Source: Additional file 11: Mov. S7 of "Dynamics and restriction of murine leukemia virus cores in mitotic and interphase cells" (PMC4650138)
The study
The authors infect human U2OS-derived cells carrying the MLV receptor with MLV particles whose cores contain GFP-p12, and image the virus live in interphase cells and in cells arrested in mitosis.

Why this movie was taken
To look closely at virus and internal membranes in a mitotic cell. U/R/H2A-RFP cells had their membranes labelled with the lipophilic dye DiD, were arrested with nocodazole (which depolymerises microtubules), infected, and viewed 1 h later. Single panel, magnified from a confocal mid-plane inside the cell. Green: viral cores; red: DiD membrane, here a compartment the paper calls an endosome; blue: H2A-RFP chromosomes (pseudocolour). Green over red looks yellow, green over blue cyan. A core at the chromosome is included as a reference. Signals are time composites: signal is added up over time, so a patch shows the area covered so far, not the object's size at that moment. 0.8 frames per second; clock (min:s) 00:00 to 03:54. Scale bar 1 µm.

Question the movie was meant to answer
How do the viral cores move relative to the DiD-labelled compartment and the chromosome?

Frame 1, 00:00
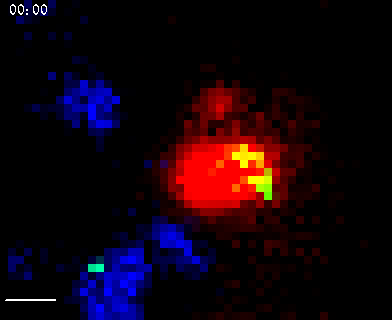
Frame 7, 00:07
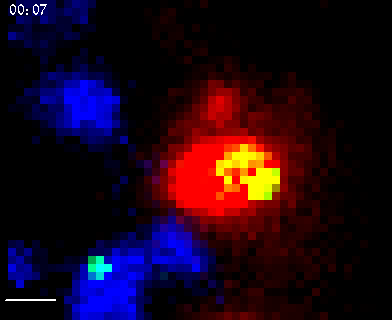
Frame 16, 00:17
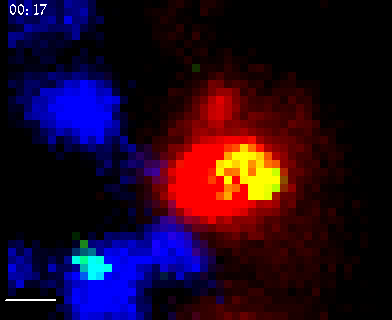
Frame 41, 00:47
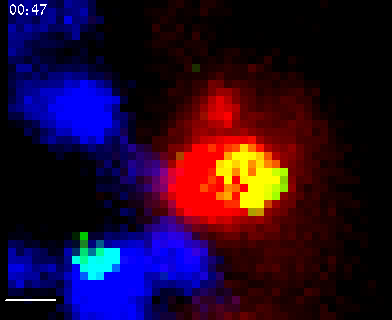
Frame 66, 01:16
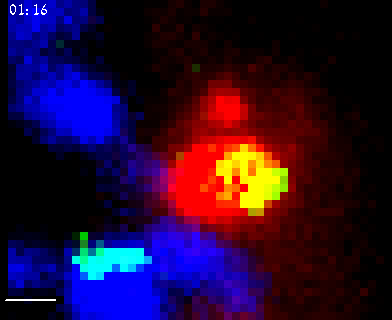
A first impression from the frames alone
Cores use only one side of the compartment, and their outermost signal lies where DiD is dim. Seen: from the first frame to the last, GFP-p12 occupies one side of a roughly 2 µm compartment, with an outer limit nearly fixed after about 00:36 at about 1.4 µm. The outer margin keeps a GFP-rich, DiD-poor rim. Inference: if cores floated freely in one open lumen they might be expected to sample more of it within four minutes, so they may be held in a subdomain, an attached DiD-poor vesicle, or on the cytosolic face (for example after fusion). This bears on whether the caption's 'engulfs' is right. Overlap cannot tell, and channel offset could contribute to the rim.

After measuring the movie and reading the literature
Virus cores stay on one compartment side
In the one compartment filmed, one or two virus cores kept to one side for about two minutes instead of roaming through it, and the seemingly membrane-poor rim is no dimmer than the compartment's blurred edge elsewhere.

What holds the cores, and whether a second compartment behaves alike, cannot be tested here: there is one compartment, one plane, no fusion or lumen marker, and none of four other movies opened has a comparable case.

A virus swallowed into an endosome might drift through its interior, cling to its membrane, or sit in a smaller vesicle within or beside it. The first reader proposed that MLV cores use only one side of a DiD-labelled compartment and that a DiD-poor rim marks a special location.

The one-sidedness is real for bright signal. The movie is a running maximum. Strong GFP never appears in the left half of the compartment, where it peaks at 76 of 255; a few dim pixels do reach there, so brief dim visits are not excluded. The footprint grows from 14 to 46 native pixels by 00:47 and ends at 50, a 1.4 µm patch whose outer limit stops at about 00:35. Persistence to the last frame is not shown: nothing rises there after about 02:20. The chromosome-bound core keeps gaining bright pixels to the end, so general bleaching is unlikely.

The rim does not hold up. DiD at GFP rim pixels averages 187, against 180 at GFP-free edge pixels (permutation P for dimmer = 0.70). Compared with the right edge alone GFP pixels are slightly dimmer (187 v 196), on very few pixels. The rim is best read as the compartment's blurred border; a fixed channel offset, about a quarter pixel in Mov. S1, is too small alone.

Simulated particles were viewed through the same running maximum. Two fixed points jittering about 0.1 µm, or particles kept in a subregion 0.8 µm across, reproduce the growth. Free diffusion at the slow rate of the paper's mitotic cores matched side, plateau and area in 10 of 600 runs. But side alone came out in 126 of 400 one-particle runs, so one-sidedness by itself proves little; and very slow drift plus jitter fits in up to about half of runs. The cores therefore probably do not roam freely (about 65% held), while membrane binding, an intraluminal vesicle, a touching endosome and a cytosolic-face core remain open. 'Engulfs' is neither proved nor contradicted.

The paper already reports movement restricted within the endosome borders; Fig. 2, Fig. S4 and the supplements opened add nothing on side preference. Restricted retroviral cores in endosomes and minutes-long trapping in endosomal subcompartments are published. What is left is a small detail of a reported result.

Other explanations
1. Rim as blur and spot size, with motion between channel exposures: about 90% for the rim. GFP rim pixels are not dimmer in DiD than GFP-free edge pixels. Mov. S1 puncta (n=1499) show a median GFP-DiD offset of only about 0.2-0.25 px, so static misregistration alone is too small, though typical separation is 1.1 px; Mov. S2 shows a moving particle split between channels.

2. Free diffusion in one open lumen at ordinary mitotic-core mobility: about 10%. Rarely gives side plus plateau (10 of 600 runs), but the side alone is common with one particle.

3. Very slow drift in the whole lumen: not excluded; over two minutes it looks the same as being held.

4. A separate core-bearing endosome touching the larger DiD body: about 25%, a version of 'held'. Saturation hides any gap. DiD spreads left at frames 66-116 without bright GFP following, which would fit, as would deformation.

5. Core on the cytosolic face after fusion: about 10%. No fusion reporter, and the rim argument for it fails.

6. Plateau from bleaching, focus or clipping: limits claims after frame 120; gap filling at frames 91-120 and late chromosome-core rises speak against it before then.

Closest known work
Nearest: PMC3349758 (opened, passages): avian retrovirus Env pseudotypes with MLV Gag cores; viruses and cores within endosomes have restricted mobility, attributed to intralumenal vesicles. Same: retroviral cores confined in endosomal compartments, live. Differs: pH and fusion reporters, ammonium chloride block, not mitotic cells, no side-of-lumen analysis in the passages read.

PMC4650138 (source, opened): same movie; claims confinement by endosome borders.

PMC3764215 (opened, passages): flavivirus-delivered dye stays in an endosomal subcompartment 251±97 s before a second release. Same: minutes-long holding. Differs: virus and readout.

PMC13098200 (opened, passages): electron tomography of influenza virus in loose and tight contact with limiting membrane and intraluminal vesicles. Differs: static, IFITM3-arrested.

PMC3531515 (opened, passages): the GFP-p12 system and spinning-disc set-up; chromosome docking, not endosomes.

Left as new: only the one-sided, plateauing footprint in a single mitotic-cell compartment.

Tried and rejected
DiD-poor rim as biology: rejected against GFP-free edge pixels, permutation P = 0.70. Static misregistration as sole cause: rejected, Mov. S1 offset about 0.2-0.25 px; S2 and S5 offsets are few and motion-dominated, not used as numbers. Summed composite: rejected, few steps per pixel. Bleaching or focus loss before frame 120: unlikely. One-sidedness alone as proof of holding: rejected, one freely diffusing particle gives it in 126 of 400 runs. First script failed on a missing module.

